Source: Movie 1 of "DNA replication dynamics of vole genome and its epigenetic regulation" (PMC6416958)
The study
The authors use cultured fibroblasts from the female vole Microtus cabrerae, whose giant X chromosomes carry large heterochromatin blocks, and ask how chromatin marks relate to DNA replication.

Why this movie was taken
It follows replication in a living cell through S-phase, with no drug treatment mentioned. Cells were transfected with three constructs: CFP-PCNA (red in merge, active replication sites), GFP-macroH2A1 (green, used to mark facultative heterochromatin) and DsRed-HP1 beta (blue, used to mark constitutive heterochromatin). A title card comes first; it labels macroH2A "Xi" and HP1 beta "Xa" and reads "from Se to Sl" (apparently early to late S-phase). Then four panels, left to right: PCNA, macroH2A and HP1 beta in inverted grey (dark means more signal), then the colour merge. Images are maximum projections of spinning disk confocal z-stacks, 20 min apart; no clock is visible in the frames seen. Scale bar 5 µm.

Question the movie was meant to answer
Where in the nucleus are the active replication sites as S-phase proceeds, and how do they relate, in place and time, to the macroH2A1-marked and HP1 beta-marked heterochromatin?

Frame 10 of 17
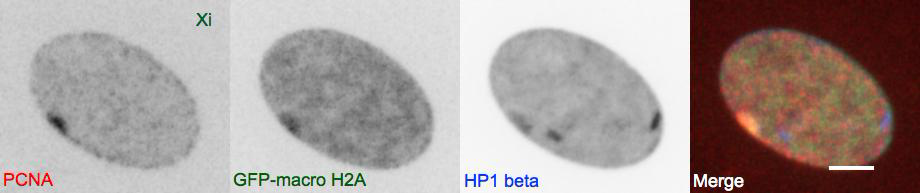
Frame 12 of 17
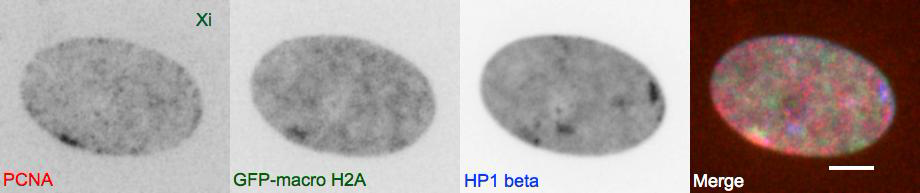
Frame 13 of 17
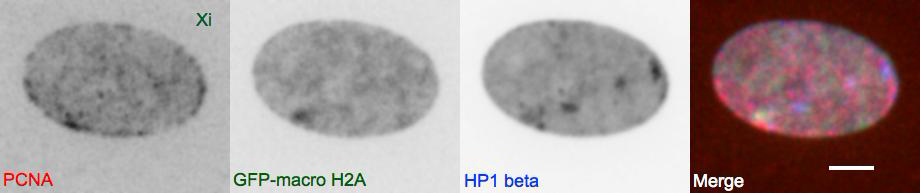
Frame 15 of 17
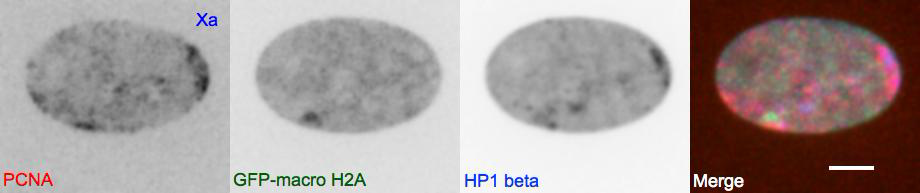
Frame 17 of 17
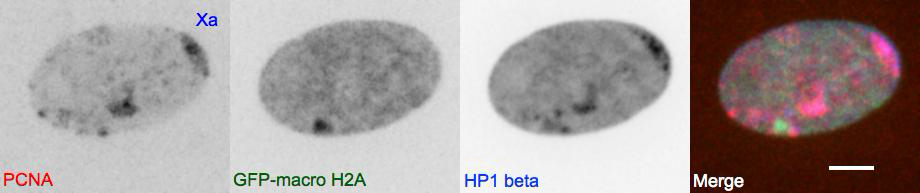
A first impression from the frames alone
Two HP1 beta-rich blocks in one nucleus replicate at different times, and the inner one fills abruptly. Seen: PCNA surrounds and overlaps the far-end block in frames 14-15 and covers its core by frame 16. The inner block then has only clusters around or partly over it. In frame 17 one dense PCNA mass matches its outline, including a side projection. Known: constitutive heterochromatin usually replicates late, and the M. cabrerae X carries large constitutive blocks. Inference: HP1 beta level alone does not set the timing. If the inner block is the constitutive part of Xi, equivalent blocks on the two X chromosomes replicate asynchronously, and Xi is copied in two windows more than two hours apart. It could equally be autosomal. The switch within one 20 min interval suggests near-synchronous firing.

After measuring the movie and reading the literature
Two matching heterochromatin blocks replicate about 25 minutes apart
In the one vole nucleus filmed, two similarly marked blocks of silent chromatin, probably the same region on two copies of the X chromosome in a cell with doubled chromosomes, are both copied late but fill with replication protein about 20 to 30 minutes apart.

What cannot be tested comes first: there is one cell, one movie, no X paint and no z-stack. Identity of the blocks, their usual order and the cause of the delay are open.

In this cell, two blocks rich in HP1 beta fill with the replication protein PCNA one after the other. Over the outer block's core PCNA climbs from 1.1 times the nuclear median in frame 13 to 1.5, 2.1, 2.9 and 3.6 in frames 14-17. The inner block reads 1.2, 1.4 and 1.7 and then 3.8. Strong PCNA covers none of the inner core until frame 17, then all of it, whereas the outer core goes through one third. At equal thresholds the lag is 0.9-1.6 frames, 18-31 minutes, shrinking as the threshold rises.

Several measurements temper this. PCNA near the inner block was already rising from frame 14, and in frame 16 it was displaced from the HP1 beta maximum by about 6 pixels. Frame 17 is the sharpest in PCNA, so the jump may be exaggerated. Saturation and HP1 registration show nothing unusual. 'Fills abruptly' therefore holds for the core at 20 minute sampling; 'near-synchronous firing' is untested.

The key fact for interpretation is that these cells are tetraploid, with two H3K27me3-marked and two H3K9me3-marked giant X chromosomes. Two HP1 beta blocks are expected, and Fig. 2b arrows both as late-replicating in what looks like frame 17. The inner block carries little macroH2A. Copying of Xi in two windows is thus unsupported, though not excluded: only one clear macroH2A body is visible where two are expected, and the inner block has slightly more macroH2A than the outer one.

That HP1 beta level alone does not set start time fits this one pair, at levels of 1.6-1.8. But the stagger is small beside a block replication time of 1.8 +/- 0.6 h, and the fixed cell in Fig. 2a shows both H3K9me3 blocks active together. Chance variation is enough to explain it.

The paper reports the two late blobs and synchrony within blocks but, in what I read, no offset between them. The nearest outside work, PMC6949026, shows asynchronous replication of like centromeric domains in mouse; PMC4479011 gives offsets of similar size between human homologues. What is left as new is one measured offset in one vole nucleus. Filming many cells in 3D at short intervals, with X paint afterwards, would test whether one copy regularly leads.

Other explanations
1. Inner block is the constitutive part of Xi (X*), copied in a second window (first reader). For: X* metaphase profiles show some H3K9me3 (Fig. 1c); the block lies near the Xi body; only one macroH2A body. Against: little macroH2A on it; the authors assign HP1 beta blocks to X. About 10%.
2. Autosomal heterochromatin. For: no FISH; other small HP1 beta spots exist, e.g. near (160,83) in frame 13. Against: the large PCNA mass, 505 px above 2.2, and Fig. 2b's assignment. About 10%.
3. PCNA mass above or below the block. For: maximum projections only, and a displaced PCNA maximum in frame 16. Against: frame 17 r 0.80 at zero shift, best shift 2 px. About 5%.
4. Focus or contrast change makes filling look abrupt. For: PCNA is sharpest in frame 17 and the nucleus rotates about 8 degrees. Against: ordinary HP1 registration. May exaggerate the jump; about 10% as full cause of the abruptness; does not explain the outer block's earlier PCNA.
5. Near-synchronous origin firing in the inner block. Fits the jump from 1.67 to 3.78, but 20 min sampling cannot test it and foci gather from frame 14. Untested.
(1-3 compete on what the inner block is; 4-5 concern only the abruptness.)

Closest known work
Nearest outside paper, PMC6949026 (opened in passages): live PCNA in mouse cells; minor satellite domains of different chromosomes replicate asynchronously, and replisomes assemble over heterochromatin in temporal order. Same kind of asynchrony; differs in species and in using small centromeric domains of different chromosomes.
PMC6416958 (source, opened): same movie and same two late blobs; no offset given.
PMC4479011 (opened in passages): homologues replicate together in about 91.5% of the human genome; asynchronous domains average about 48 min. Similar size of offset; population sequencing.
PMC11514477 (opened in passages): macroH2A1 and synchronous Xi firing in mouse.
PMC5793180 (opened in passages): make-up and position of the M. cabrerae X block; no timing seen in the passages.
PMC10442229 (abstract only): Xi replicates rapidly and uniformly.
Left as new: only the measured 18-31 min offset between two HP1 beta blocks in one M. cabrerae nucleus.

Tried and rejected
Chance overlap: rejected for frame 17 (percentile 1.00), not for the inner block before frame 17. Splice or missing frame: nothing unusual at 16->17, but the test was not validated on a known splice. Saturation: none in PCNA. Two-window Xi copying: not supported, not excluded. PCNA shell before core: weak at the inner block in frame 16 (core 1.61, rim 1.85) and absent at the outer block in frame 15 (2.08, 1.96), so dropped. Single-step firing: not supported as stated, since excess PCNA near the inner block rises from frame 14. Consistent order between blocks: cannot be run (one cell). Searches found no report of the offset; only open papers' titles and abstracts were searched.

